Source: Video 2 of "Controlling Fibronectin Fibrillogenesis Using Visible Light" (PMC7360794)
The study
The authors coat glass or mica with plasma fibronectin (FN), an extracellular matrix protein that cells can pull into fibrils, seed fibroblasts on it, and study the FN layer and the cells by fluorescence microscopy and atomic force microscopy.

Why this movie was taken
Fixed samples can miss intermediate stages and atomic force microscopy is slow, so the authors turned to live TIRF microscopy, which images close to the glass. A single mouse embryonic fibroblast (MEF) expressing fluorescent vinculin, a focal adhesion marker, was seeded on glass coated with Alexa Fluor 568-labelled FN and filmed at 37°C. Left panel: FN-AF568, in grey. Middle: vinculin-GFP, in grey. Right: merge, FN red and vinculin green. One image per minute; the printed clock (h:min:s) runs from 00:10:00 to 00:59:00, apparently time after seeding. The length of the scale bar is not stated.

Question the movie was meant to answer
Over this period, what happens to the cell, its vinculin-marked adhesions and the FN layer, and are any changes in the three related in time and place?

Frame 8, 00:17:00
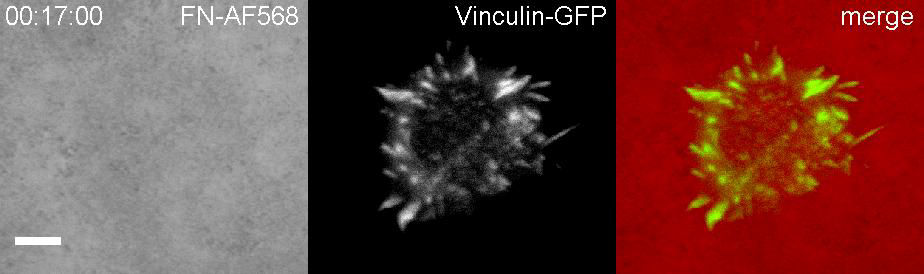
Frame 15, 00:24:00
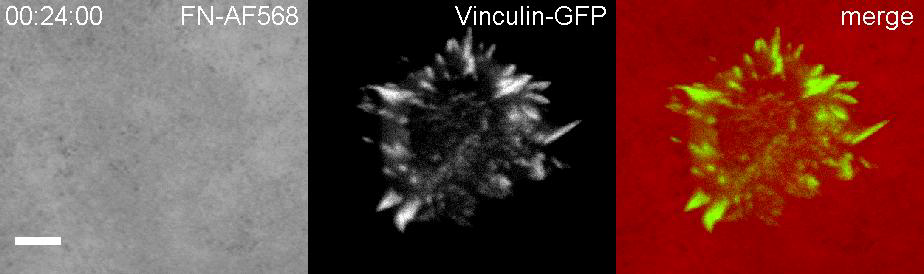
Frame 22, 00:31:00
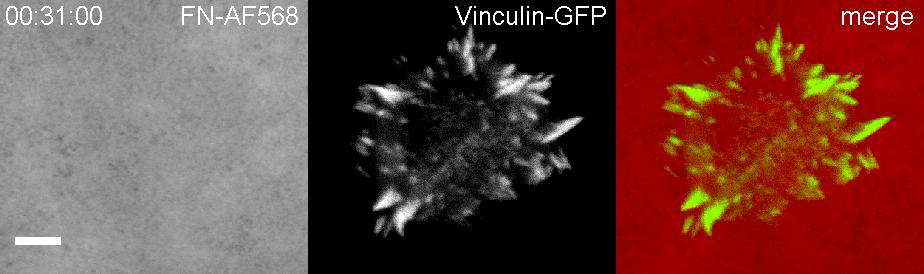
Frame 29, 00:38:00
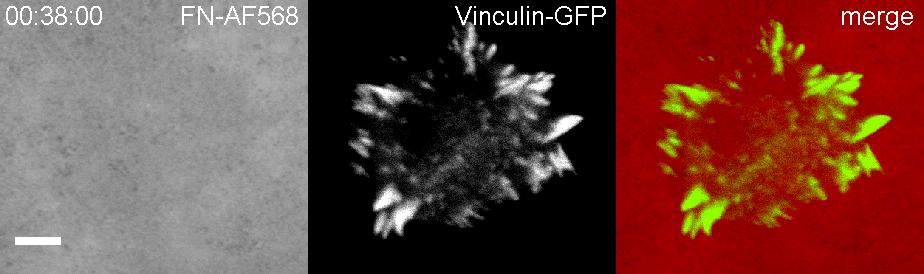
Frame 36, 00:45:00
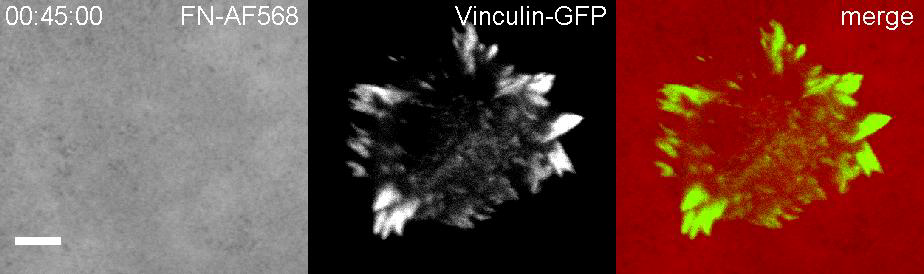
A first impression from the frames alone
Adhesions fade in place; none visibly slides toward the cell centre. Seen: replaced adhesions dim where they stand, with no inward-travelling streaks. Known: fibril formation involves movement of fibronectin-bound α5β1 out of peripheral adhesions, and on covalently fixed fibronectin cells tend to keep large focal adhesions. Inference: the block may lie at integrin translocation or at an unyielding ligand, so the thick rim wedges could be a consequence of a layer that cannot be pulled loose. Vinculin is a poor marker of fibrillar adhesions, so α5β1 movement could be missed.

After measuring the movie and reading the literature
Cell grips dim without inward sliding
In the one fibroblast filmed, older grip points dim near where they formed and show no general inward slide, on a fibronectin layer that does not measurably move; the cause was not tested in this movie, but the paper's finding that light makes the layer too stiff to pull would explain it.

A fibroblast on fibronectin is expected to make adhesions at its rim and then move fibronectin-bound receptors inward, pulling the protein into fibrils. The first reader saw no such inward movement in this movie. I agree in the main, for one cell. The test that would settle the cause, the same live film on unexposed fibronectin, does not exist in this paper and could not be run.

The whole field drifts 3.65 pixels, which I corrected. All 7 older patches that I sampled dim; the left-flank ones fall to 2-12% of peak. Summed vinculin nearly doubles, so bleaching is unlikely. Of 147 adhesion tracks, 6 move inward and 6 outward faster than 0.2 px/min. Local flow is -0.010 px/min in a test that registers an imposed 0.12. The paper's fibril growth rates would be about 0.14-1.7 px/min at my inferred scale.

Some results cut the other way. The rim has a faint inward bias (5 fast inward tracks to 2 outward; flow -0.021 px/min). Of 8 inner edges followed, 5 end further out, 1 is flat and 2 move inward. Several rim wedges grow instead of fading. Dim or isolated sliders could be missed.

The fibronectin under the cell does not move radially in 39 tiles, although a synthetic 0.5-pixel pull was recovered; its brightness falls by 0.7%, which I cannot explain. Video 4, with other cells, gentler imaging and manganese, shows fibronectin being reorganised, but has no adhesion marker. The finding therefore cannot be repeated, or shown absent, in the other movies.

Of the two proposed blocks, the unyielding ligand rests on the authors' experiments more than on this movie. Illuminating the layer before seeding blocks fibrils. Exposed fibronectin needs about four times more force to start rearranging. Fixed REF52 cells on exposed fibronectin keep adhesions at the edge, which the authors relate to centripetal translocation. A separate fault in integrin translocation is untested; vinculin is a poor marker for it, though it can report sliding in other settings. That thick wedges result from the block is inference.

The paper neither states nor measures the lack of sliding here, and calls adhesion dynamics normal, but it supplies the explanation and a fixed-cell counterpart. Katz 2000, recalled but not opened, is a likely precedent. This is a modest live example of a known principle.

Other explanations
1. Ordinary turnover in a spreading cell, unrelated to FN stiffness (about 30%). For: focal adhesions are often stationary in non-retracting cells (established knowledge), the rim was advancing, and the authors call the dynamics normal. Against: on unexposed FN, fixed cells at matched times have radial fibrils and REF52 cells have many central adhesions.
2. alpha5beta1 or tensin moves inward unseen because vinculin leaves fibrillar adhesions (about 10% as the main account). For: central fibrillar adhesions were reported largely devoid of vinculin, and dim sliders escape my tracker. Against: FN does not move or bundle visibly, so FN-bound integrin is not carrying this layer inward at the tile scale. Weakly bound integrin is not excluded.
3. Bleaching, drift, focus or display (small). Summed vinculin rises; drift was corrected; FN contrast is stable after the first frames. Lifting of the ventral membrane out of the TIRF field may add to the left-flank fading and was not tested. The movie clips dim vinculin and saturates wedges; Fig 2A, displayed differently, shows diffuse central signal but no inward streaks.
4. Direct light damage to the cell. Not needed for the FN block, since pre-illumination suffices, but an effect on adhesions in this movie is not excluded.

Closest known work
Nearest opened: PMC7360794 (the source): same layer, same block, edge-restricted adhesions on exposed FN in fixed REF52. Left as new: only a live measurement, in one MEF, that vinculin adhesions do not generally slide.
PMC7328166 (opened, passages): ligand-bound alpha5beta1 translocates centripetally from focal adhesions; active alpha5beta1 marks fibrillar adhesions, which are largely vinculin-free. Supports the marker caveat; no light-treated FN in the passages read.
PMC11217342 (opened, passages): KANK1 optogenetics makes vinculin-marked adhesions slide inward and vanish within about 10 min, while incomplete-construct controls under the same light were unaffected. Shows that vinculin can report sliding; different cell and trigger.
Katz 2000, PMC14830 (id from the reference list in a check, not opened): from memory, covalently immobilised FN blocks segregation of fibrillar adhesions and keeps large focal adhesions. Probably the closest conceptual precedent; a lead, not verified here.
Pankov 2000, PMC2174533 (id from a check, not opened): tensin-dependent alpha5beta1 translocation, as cited by the source and PMC7328166.
PMC9462884 (search hit, not opened): tensin3-talin interaction in fibrillar adhesions.

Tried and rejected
Drift as the source of apparent motion: present and corrected. Bleaching: unlikely, summed vinculin rises. Repeated frames: none in the vinculin panel, frame differences 4.4-6.8. Creep of FN toward the cell centre: rejected at the scale of 40-px tiles, not below it. Tracker sensitivity: adequate for bright sliders at >=0.5 px/min, inadequate for dim ones and at 0.15 px/min. Tile flow with imposed motion covers average flow down to 0.12 px/min, but not isolated dim sliders. Video 4 as an adhesion control: rejected, no adhesion channel; useful only as an FN positive control, bright-structure contrast 0.054 to 1.03 against 0.080 to 0.088 here. Not run: membrane lift-off test (no second channel for the membrane). Two scripts failed and were rerun (checks in part, 25).

